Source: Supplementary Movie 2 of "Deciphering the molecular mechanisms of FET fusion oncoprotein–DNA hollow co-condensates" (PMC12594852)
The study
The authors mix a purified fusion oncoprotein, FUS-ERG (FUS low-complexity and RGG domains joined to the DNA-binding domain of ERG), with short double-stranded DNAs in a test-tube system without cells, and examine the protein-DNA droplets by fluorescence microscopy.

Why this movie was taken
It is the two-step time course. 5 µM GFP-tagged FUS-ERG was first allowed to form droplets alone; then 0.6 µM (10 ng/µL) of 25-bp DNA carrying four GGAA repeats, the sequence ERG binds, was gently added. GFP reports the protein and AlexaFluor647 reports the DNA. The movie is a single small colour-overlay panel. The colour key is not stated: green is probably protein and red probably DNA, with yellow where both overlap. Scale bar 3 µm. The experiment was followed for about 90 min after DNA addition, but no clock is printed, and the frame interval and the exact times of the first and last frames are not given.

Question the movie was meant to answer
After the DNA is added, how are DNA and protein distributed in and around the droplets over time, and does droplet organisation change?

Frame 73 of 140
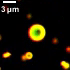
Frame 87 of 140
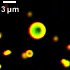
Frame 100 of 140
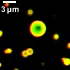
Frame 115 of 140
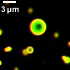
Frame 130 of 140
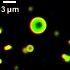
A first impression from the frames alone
Concentric layers: DNA-rich rim, DNA-poor protein layer, core poor in both. Frames show: the DNA-poor region spreads well beyond the protein-poor core. By 100-115 a protein-dominated zone nearly encircles the core, and by 140 DNA forms a thin outer ring while FUS-ERG fills a much thicker shell. A sideways channel offset gives a one-sided pattern and cannot produce a full ring. Inference: two protein states coexist, DNA-bridged at the surface and DNA-poor inside. DNA is limiting relative to protein, so there may be too little to fill the shell. Protein saturation prevents comparing protein density between layers.

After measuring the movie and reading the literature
DNA rim around protein shell, possibly dye fading
In one large droplet the DNA dye ends as a thin rim outside a broader protein shell, but its DNA signal more than halves while protein stays level, so uneven fading of the dye is a likelier, though untested, cause than two kinds of protein.

First, what cannot be tested here: there is no light-dose series, dye swap, unclipped data or unexposed field, so the cause is not established.

When short GGAA DNA is added to FUS-ERG droplets, the DNA soaks in and a hollow centre opens. The first reader saw, late in the movie, a thin DNA rim outside a thicker protein shell around a core poor in both.

That pattern is real in the image, in 1 of 1 large droplet. From frame 73 to 140 the inner edge of the DNA ring moves from about 2.8 to 5.2 pixels, while the displayed protein edge stays between 0 and 3 and both outer edges end near 8. At equal DNA level, protein is brighter on the inner flank in 16 of 16 quadrant readings, so a shared profile with different gain is excluded; a fit needs a 13-20% size change. Shell thickness is not measurable because protein is clipped over about half the inner droplet. The one small ring measured has nearly matching profiles, but is barely resolved.

The proposed cause, two coexisting protein states, is not supported. This droplet's DNA signal falls 57% in a nearly straight line while protein stays level, after DNA had filled it. In the 9 of 48 sectors that stay unclipped, all on one side, the inner shell loses signal faster than the rim. Fading everywhere with fresh dye entering at the surface fits better than uniform fading.

Several results go against fading. Summed red elsewhere in the field does not fall, though focus confounds it. The model fills the droplet in about 206 frames, but it reached display ceiling by about frame 22. A simple rescaling also reproduces much of the thinning. The paper's Fig. 2a panels may be one continuously exposed field, and they show no late thin ring.

Those same panels show overlapping DNA and protein shells at 90 min, and mean DNA is highest then. Super-resolution images of premixed shells put DNA toward the inside and middle, as does the model. The paper plots a DNA coat on a filled droplet at time zero, but no late DNA-poor layer in what was read.

My reading: a real image pattern, more likely from uneven dye loss and clipped display than from new layering. I give interior-first fading about 50%, display alone 18%, optics 10% and true redistribution about 22%. Peripheral DNA and core-shell states are known in simulations. The end of Movie 2 should not be taken alone as the final DNA layout.

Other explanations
1. Real DNA redistribution leaving a DNA-poor protein layer, DNA limiting (first reader). About 22%. For: concentric in 16 of 16 quadrant readings; shape change in unclipped sectors; 0.6 µM DNA to 5 µM protein. Against: does not by itself explain the 57% fall in red unless DNA also leaves the droplet; Fig. 2a(vii) and premixed Fig. 1b(v) show coincident shells; STED shows DNA highest in the inner to middle shell (Fig. 3f), though with premixed DNA, SNAP-tagged protein and 1% labelled DNA. Two protein states were not measured at all.
2. Display effect alone (uniform fading, loss of clipping, dark cut-off, saturated green). About 18%. For: heavy clipping; a free affine rescaling of the late red profile matches earlier ones within rms 7-14. Against: flank asymmetry and the r5/peak fall, so it explains the thinning better than the layering.
3. Optics: colour magnification, larger red blur, coarse colour coding, focus drift. About 10%. For: colour resolution is halved if 4:2:0 encoded (assumed); small-object brightness swings with focus; the small ring also has red slightly wider than green. Against: simulated identical shells gave inner edges within about 1.2 px unless lumen signal was strongly amplified; at the highest gain the green outer edge moved past 9 px, not observed.
4. Sideways channel offset: rejected for the late ring; may add to the one-sided look near frames 47-73.

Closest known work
Nearest, PMC12594852 (source, opened): same droplets and DNA; reports an early DNA coat and a late co-localised shell. Left as new: only the late image of a DNA rim outside a broader protein shell, in 1 droplet, and its cause is untested.
PMC12478860 (opened, keyword passages): simulations with DNA at the periphery of protein condensates, or DNA-bound cores under a protein-rich shell; no hollow core, and 250-bp DNA in the phase diagrams read.
PMC12373509 (opened, keyword passages): short DNA invading DNA condensates as a bright inward front. Shares slow penetration; there the front moves in, here red withdraws from the inside.
PMC8894376, PMC7935978, PMC13001306 (search abstracts only, not opened): hollow prion-synuclein-RNA condensates; FET fusion condensates on DNA; layered and vesicle-like protein-RNA simulations.

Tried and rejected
- Channel offset: full ring remains with own-centre profiles in 4 of 4 quadrants late.
- Same profile plus clipping: rejected unless rescaled 13-20%.
- Identical shells through simulated 4:2:0 coding: no match with coincident outer edges.
- Uniform fading: rms 21.1 against 12.4 with rim supply, but a free affine rescaling fits within rms 7-14, so not excluded for the thinning alone.
- Bleaching-exchange model: better fit, but fill time about 206 frames against display-level filling by about frame 22; not a confirmation.
- Other objects as a fading control: mixed and confounded by focus.
- Small ring as a layering control: profiles match, too small to be decisive.
- Movie 3 radial profiles: protein measurement failed on panel centring; by eye only.

